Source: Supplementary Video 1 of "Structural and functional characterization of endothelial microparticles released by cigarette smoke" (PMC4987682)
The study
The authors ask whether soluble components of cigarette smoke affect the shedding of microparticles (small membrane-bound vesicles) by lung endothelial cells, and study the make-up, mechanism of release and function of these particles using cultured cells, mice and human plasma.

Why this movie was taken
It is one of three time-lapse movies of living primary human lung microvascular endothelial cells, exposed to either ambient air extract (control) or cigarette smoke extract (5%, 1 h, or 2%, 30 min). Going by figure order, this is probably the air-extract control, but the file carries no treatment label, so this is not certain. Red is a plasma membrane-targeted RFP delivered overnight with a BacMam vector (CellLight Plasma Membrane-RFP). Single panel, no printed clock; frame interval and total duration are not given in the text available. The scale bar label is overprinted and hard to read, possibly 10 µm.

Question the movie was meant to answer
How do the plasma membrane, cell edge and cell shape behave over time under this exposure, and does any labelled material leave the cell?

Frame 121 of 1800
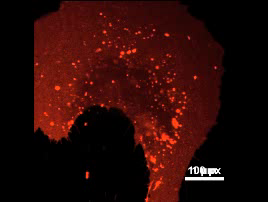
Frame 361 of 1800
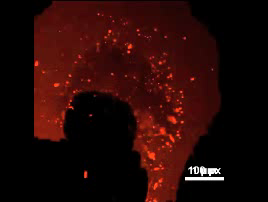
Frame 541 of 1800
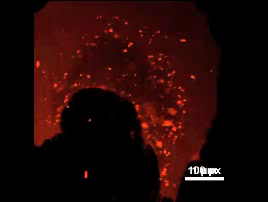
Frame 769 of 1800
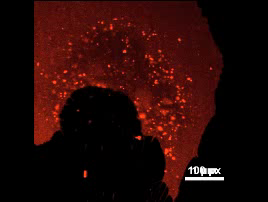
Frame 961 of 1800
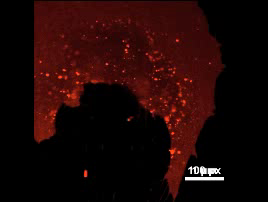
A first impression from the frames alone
Labelled body outside the resolved edge brightens and compacts over many images. Seen: a barely visible smudge outside the flank (about 305–406) becomes a spot (457–508), then two small spots (609), then one bright compact body (711–914), while nearby large perinuclear bodies dim. Simple debris should keep its label or bleach. Established: migrasomes on retraction fibres can enlarge after forming, by receiving membrane or contents through the fibre. Inference: this piece may gain membrane from the cell through an unresolved tether, or thin fibres may be collapsing into it. Descent into focus could give the same brightening. If real, material would leave the cell gradually through a fibre, not by budding, which a search for blebs would miss.

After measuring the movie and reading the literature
Membrane speck outside a control cell grows brighter
One speck of labelled membrane just outside one retracting control lung endothelial cell brightened about five-fold in a single optical plane and then moved off and faded, but nothing here shows whether it gained membrane or only changed height.

What cannot be settled comes first. Whether this speck gained membrane needs an unsaturated z-stack, bleaching recovery or a migrasome marker. None exists here, so cause and mechanism are untested, and the count is one body in one cell.

As endothelial cells pull back an edge they can leave membrane behind. One such speck, off the flank of a retracting arc, brightens. Across distinct images (each held 30 frames) its integrated red signal climbs from 760 at frame 328 to about 1,360 by 508, 2,843 by 628, and near 4,200 from 748 to 928, with its peak at or near clipping. Two spots at 568-628 become one. Fixed debris falls about 10% and another particle in the bay dims, so global gain is not the cause. The first reader's 'compacts' fails: half-maximum area is 18 px at first, then 5-12, then 13-17.

For true accumulation: total off-cell label nearby rises about fourfold; the second rise comes while the flank's sharpness is flat and debris on the glass stays equally sharp, though saturated; a small spot becomes a larger one. For a height change: the first images are broad and dim, like the defocused exit images; the first doubling coincides with the flank sharpening; and the neighbouring particle changes oppositely, as slow drift could cause. Merging itself produced no jump in signal. I put accumulation at 45% and height change at 40%.

The feeding tether is not shown. Averaged registered images give only ambiguous signal between body and cell. After frame 958 the body becomes a dumbbell and moves about 40 pixels away from the flank, toward the left lobe, fading while the nearby cell edge blurs. That argues against a taut fibre to the flank and suggests, without proving, that the body left the plane. Recapture is not seen.

Among off-cell tracks of at least 10 images, 1 of 5 here doubles, against 0 of 18 and 0 of 39 in the smoke movies. Gains and treatments differ, so this is a weak negative.

Figure 1C identifies this cell as the air-extract control, marked only for lamellipodia; the paper's text describes release at retracting filopodia tips under smoke. The nearest known result is PMC9950420: puncta on retraction fibres coalesce into swellings that grow into migrasomes. Human endothelial cells make migrasomes too (PMC12226421). What is left as new is one unmarked example in a control lung cell, with focus a nearly equal rival.

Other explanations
1. Height or focus change of a body of constant content, about 40%. For: broad, dim onset; first doubling coincides with the flank sharpening (about 25-29 to 35) and loss of its crescent; bay particle (level rho -0.72) and large in-cell body go the opposite way, as tilt or slow drift could give; body probably leaves the plane at the end. Against: small spot at f388-478, second rise without flank sharpening, debris edge stable, no image-to-image correlation with focus measures (0.16, -0.06, 0.03).
2. Bright intracellular vesicles or membrane passed to the body at near-contact with the cell corner, about 10%. For: steep rise 1,979 to 4,215 at f688-748 as edge distance falls about 8 to 6 px. Against: no transfer seen.
3. Debris pushed or turned by the moving cell, about 4%. For: it moves a long way at the end. Against: sustained rise and plateau.
4. Compression or display artefact alone, about 1%. Against: about 22 successive distinct images, steady debris.

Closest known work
PMC9950420 (passages opened), nearest: in NRK cells, puncta move along retraction fibres and coalesce into small swellings, which grow as TSPAN4 is recruited; 252 bodies followed, some shrink back. Same: merging and gradual brightening outside a retracting edge. Different: fibres resolved and marker present there; here one body, no marker, no fibre. Left as new: only cell type and control condition.
PMC10397319 (opened): Rab35-positive puncta enlarge into migrasomes; molecular identity given.
PMC12226421 (opened): HUVECs make TSPAN4-positive migrasomes; passages read show no single-body growth.
PMC7308473 (opened): vascular review; vesicles grow at fibre tips and intersections.
PMC4987682 (source, opened): release at retracting filopodia tips under smoke, not this body.

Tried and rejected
Global gain, bleaching or display scaling: rejected by near-steady debris and the dimming bay particle. Held and compressed frames: handled by distinct images. Compaction: not supported by half-maximum area. Focus by image-to-image correlation: no link (difference rho 0.16 edge, -0.06 texture, 0.03 particle), but level trends leave slow height drift open. Tether search by averaging registered images: ambiguous. Automatic off-cell tracking found this body and the debris, so it detects known cases; the first run also tracked scale-bar edges and its S3 list was cut, so I repeated it with the scale bar excluded.

